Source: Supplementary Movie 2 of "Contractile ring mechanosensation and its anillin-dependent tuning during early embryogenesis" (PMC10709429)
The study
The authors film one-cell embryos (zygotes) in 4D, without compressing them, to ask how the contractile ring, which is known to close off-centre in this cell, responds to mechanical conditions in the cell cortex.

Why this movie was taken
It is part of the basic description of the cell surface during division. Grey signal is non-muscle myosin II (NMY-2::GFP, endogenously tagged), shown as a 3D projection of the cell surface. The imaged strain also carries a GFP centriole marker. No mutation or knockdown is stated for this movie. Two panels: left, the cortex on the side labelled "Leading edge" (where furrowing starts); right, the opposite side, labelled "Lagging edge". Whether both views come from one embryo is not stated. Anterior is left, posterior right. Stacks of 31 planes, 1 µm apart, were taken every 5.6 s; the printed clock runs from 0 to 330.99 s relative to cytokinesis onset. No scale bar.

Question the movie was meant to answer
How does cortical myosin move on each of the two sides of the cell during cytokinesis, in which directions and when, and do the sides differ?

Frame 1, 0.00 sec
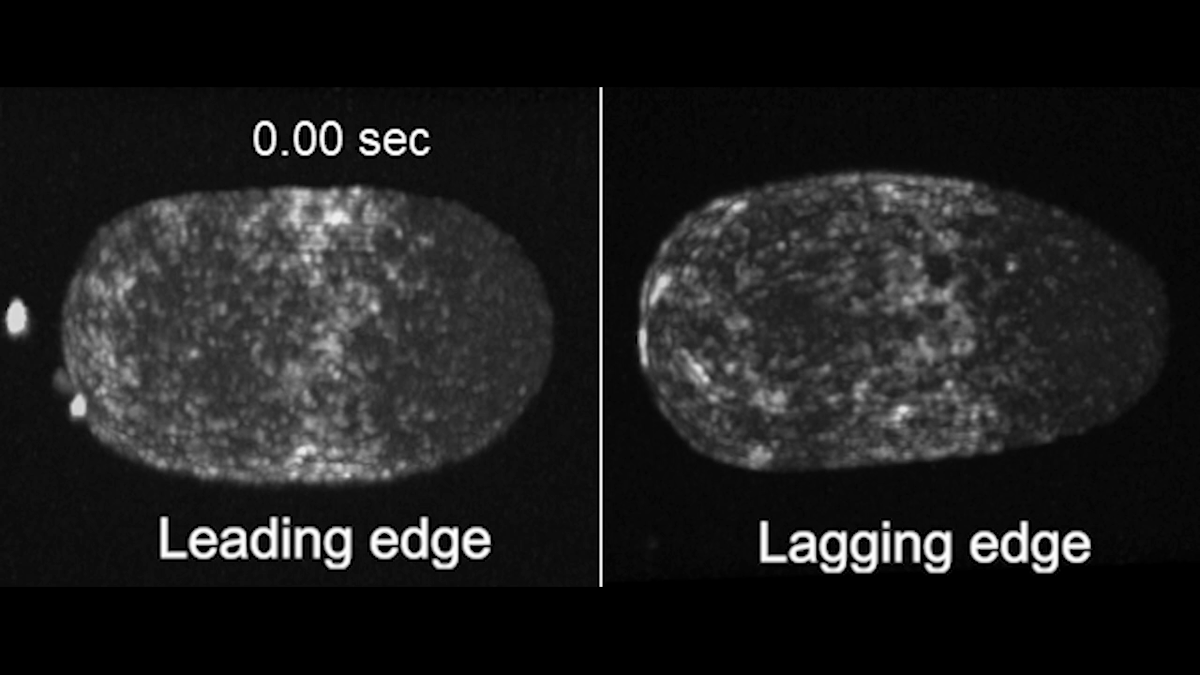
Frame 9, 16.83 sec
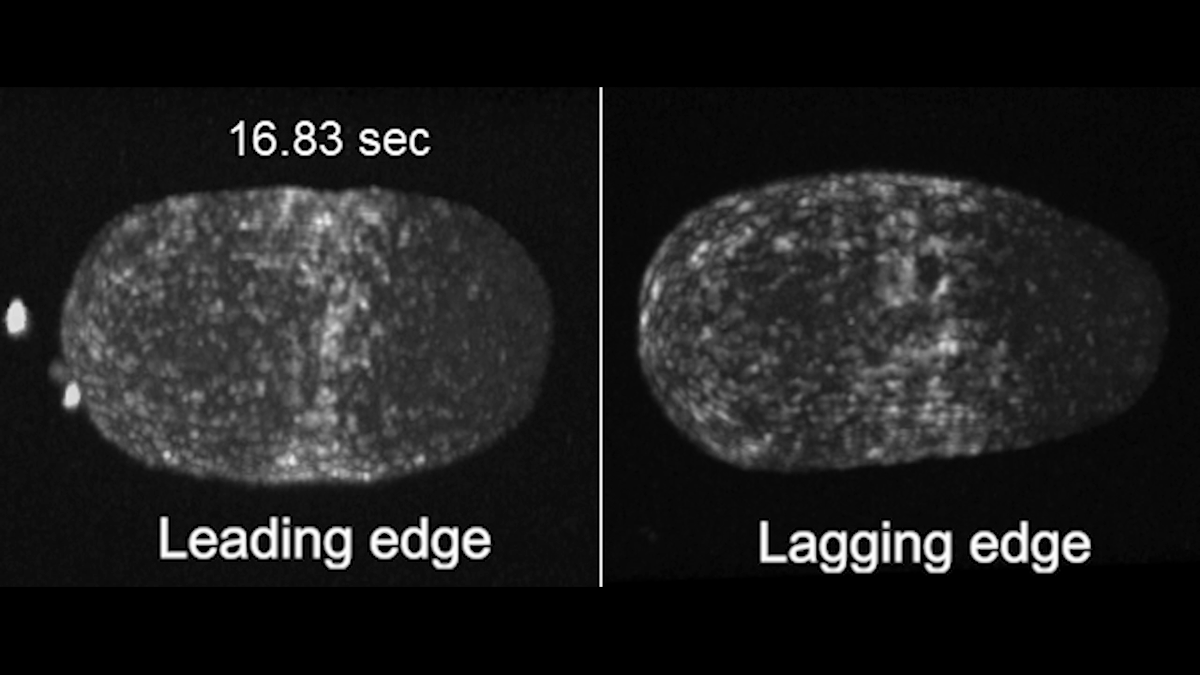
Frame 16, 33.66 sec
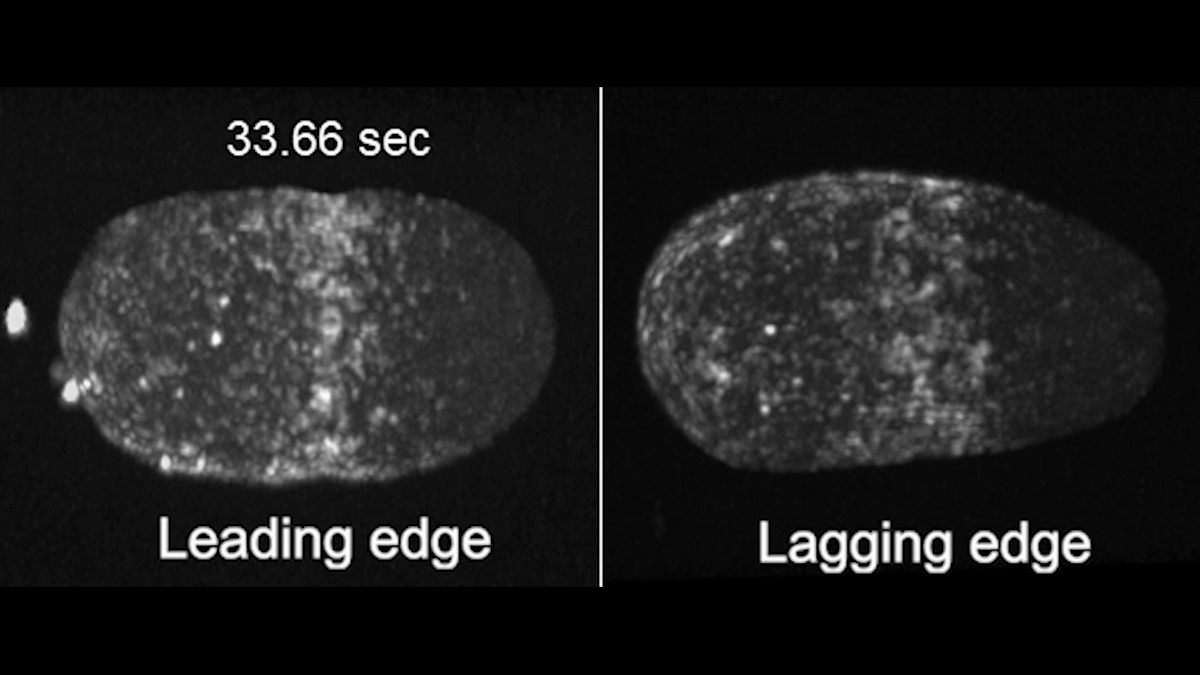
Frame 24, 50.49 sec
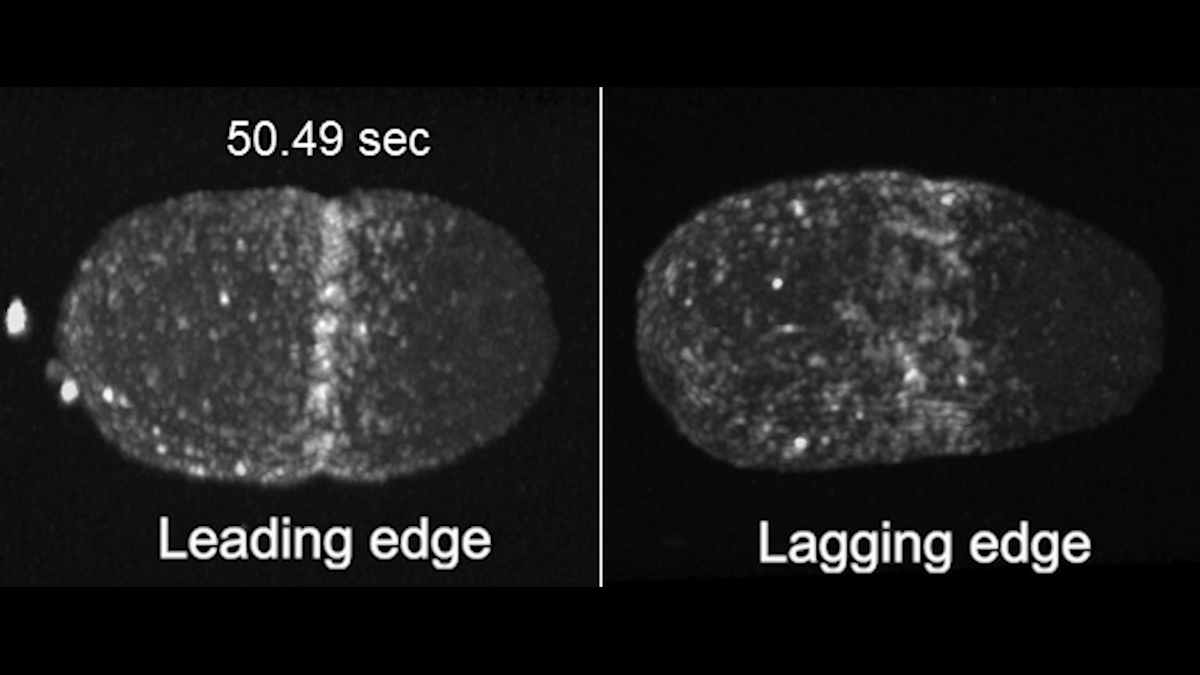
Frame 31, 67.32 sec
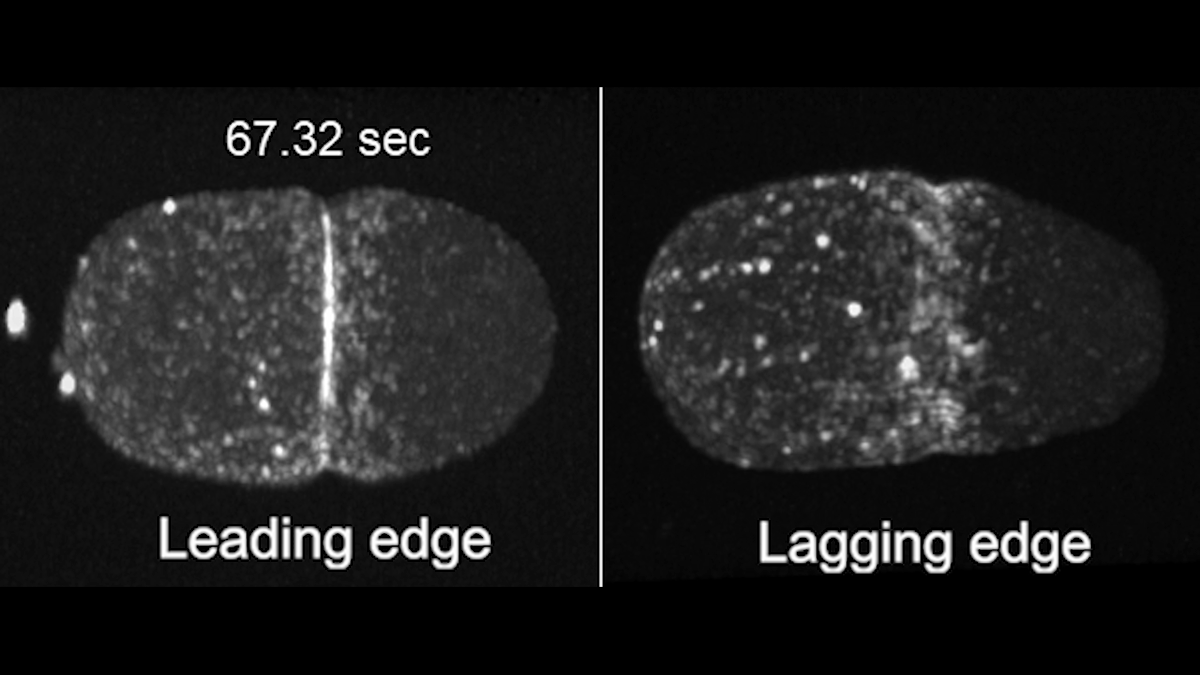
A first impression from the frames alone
A polar-body-like spot first creeps toward the anterior pole, then reverses and slides along one flank. Seen: the attached bright body shifts slightly toward the pole tip until about 67-84 s. It then reverses and moves away from the pole along one flank, mainly between about 100 and 230 s, before nearly stopping. The total path is roughly a tenth of embryo length by eye. The separate bright body outside the embryo stays fixed, so stage drift is unlikely. Established: polar bodies lie at the anterior, one held in the eggshell layers and one near the embryo surface. Inference: these may be the two polar bodies, with the attached one acting as a natural marker of polar surface motion. The reversal falls near the strongest posterior-directed anterior flow, but the slide continues after that flow stops and even reverses. It may therefore report cell turning or reshaping rather than cortical flow alone. The notes do not mention it.

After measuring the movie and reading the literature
Polar body rides the dividing cell's surface
In two dividing worm eggs, a bright speck stuck beside what is probably a polar body creeps toward the front tip and then slides back along one side, probably carried by the moving cell surface, while a second speck outside the cell stays still.

During the first division of the worm egg, a bright body attached near the anterior tip creeps toward the tip for about 75 s, then reverses and slides along one flank until about 230 s. This is real. It moves 33 px in and 65 px out, about 7% and 13% of embryo length, while a second body outside the cell stays fixed to 0.13 px. The outline keeps its position and orientation. The same sequence occurs in 2 of 2 testable embryos; in Movie 1 the attached body shifts poleward, reverses soon after onset, travels about a sixth of the embryo along the leading flank, then drifts partly back. Three of the five other movies cannot test it, and Movie 3 seems to repeat Movie 1's embryo.

What the body is can be partly answered. A faint bulge touches it on the pole side and makes the same excursion (r = 0.91 in y). In Fig 1b, apparently the Movie 1 embryo, histone fills the outside body and the bulge of the attached pair, and GFP sits partly on it and beside it. The bulge is thus probably the second polar body and the bright body a myosin-rich patch next to it. For Movie 2 this is by analogy.

The cause is not shown. The decisive test, 3D tracking against the membrane, cannot be run on projections. A weaker test was run: surface flow just inward of the body follows its motion (r = 0.50, p = 0.05, 14 of 19 bins with the same sign), and distant cortex does not (r = 0.05). Movie 1 gives r = 0.59 but p = 0.13, not significant. Printed flow arrows in Movie 3 run the same way, and the paper reports leading flow that is slightly away from the ring at onset, then toward it, drawing on the polar region. Passive carriage by cortex is the best reading, at about 0.65.

Several measurements oppose it. At 45-84 s nearby cortex streams posteriorly while the body still creeps poleward. Five of 19 bins disagree in sign. The body and bulge separate, and Movie 1's late drift back is absent in Movie 2.

After 146 s the body and most anterior cortex drift sideways about 1 px per step while the posterior hardly moves. At roughly 0.9 µm/min this is near the 0.8 µm/min rotation published for uncompressed zygotes, so a slow turn may contribute without being new. Whole-embryo rolling is unlikely.

The paper shows these bodies unlabelled and otherwise only deletes them. What remains new is a path in two embryos: a modest, mostly expected result.

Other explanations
(1) Slow late turning of the anterior side: about 0.35 as a contributor, 0.15 as main cause. For: from 146 to 258 s most anterior windows drift in +y (0 to +2.8 px/step, one -0.1) while the posterior is 0.1-0.3. Taking Fig 3a's scale bar (about 0.08 µm/px by eye), 1 px per 5.6 s is about 0.9 µm/min, close to the 0.8 µm/min rotational flow published for uncompressed zygotes, so even this would be ordinary. Against: the early slide follows the outline in x as well as y, unlike pure long-axis rotation. (2) Whole-embryo rolling or tumbling: about 0.05; outline stable, posterior does not follow, authors show no global rotation (Supplementary Fig 1b, a check, covering only 20 frames around onset). (3) Stage or rendering drift: under 0.01. (4) Loose body moved by fluid or cell reshaping: about 0.15. B-F separation and opposite-sign bins permit it; co-motion with F and local-only flow correlation speak against it. (5) Anterior edge shape changes: may explain 5-10 px wobbles, too small for the 65 px slide.

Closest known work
Nearest opened: PMC10709429 (source): ring-directed flow out of the polar region with early negative and late reversed phases; the polar body is not tracked. PMC6803361 (opened at passages): longitudinal flow toward the furrow in unloaded zygotes, rotational flow 0.8 µm/min uncompressed and up to 23 µm/min when compressed; searches found no polar body passage. What is left as new is only the path of the attached body in 2 embryos. PMC11194556 (opened at search words): ring-driven whole-cell rotation; no polar body passage. PMC11581207 (opened at search words): second polar body beside blastomeres, later engulfed, usually by AB cells; fits identity, not motion. PMC7394549, PMC4269833 (abstracts only): chiral counter-rotating flows. Six searches of open papers found no track of a polar body in first cytokinesis.

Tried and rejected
Peak tracking jumped once pixels saturated; threshold centroids used instead. Orientation jumps of 180 degrees are angle wrap. Some per-row edge traces hit the search limit and were not used for arc length. F after about 286 s switches to other foci and was excluded. Early Movie 1 centroids in bright myosin were not relied on. Tight coupling of B to neighbouring flow was tested and is moderate in Movie 2 and not significant in Movie 1.

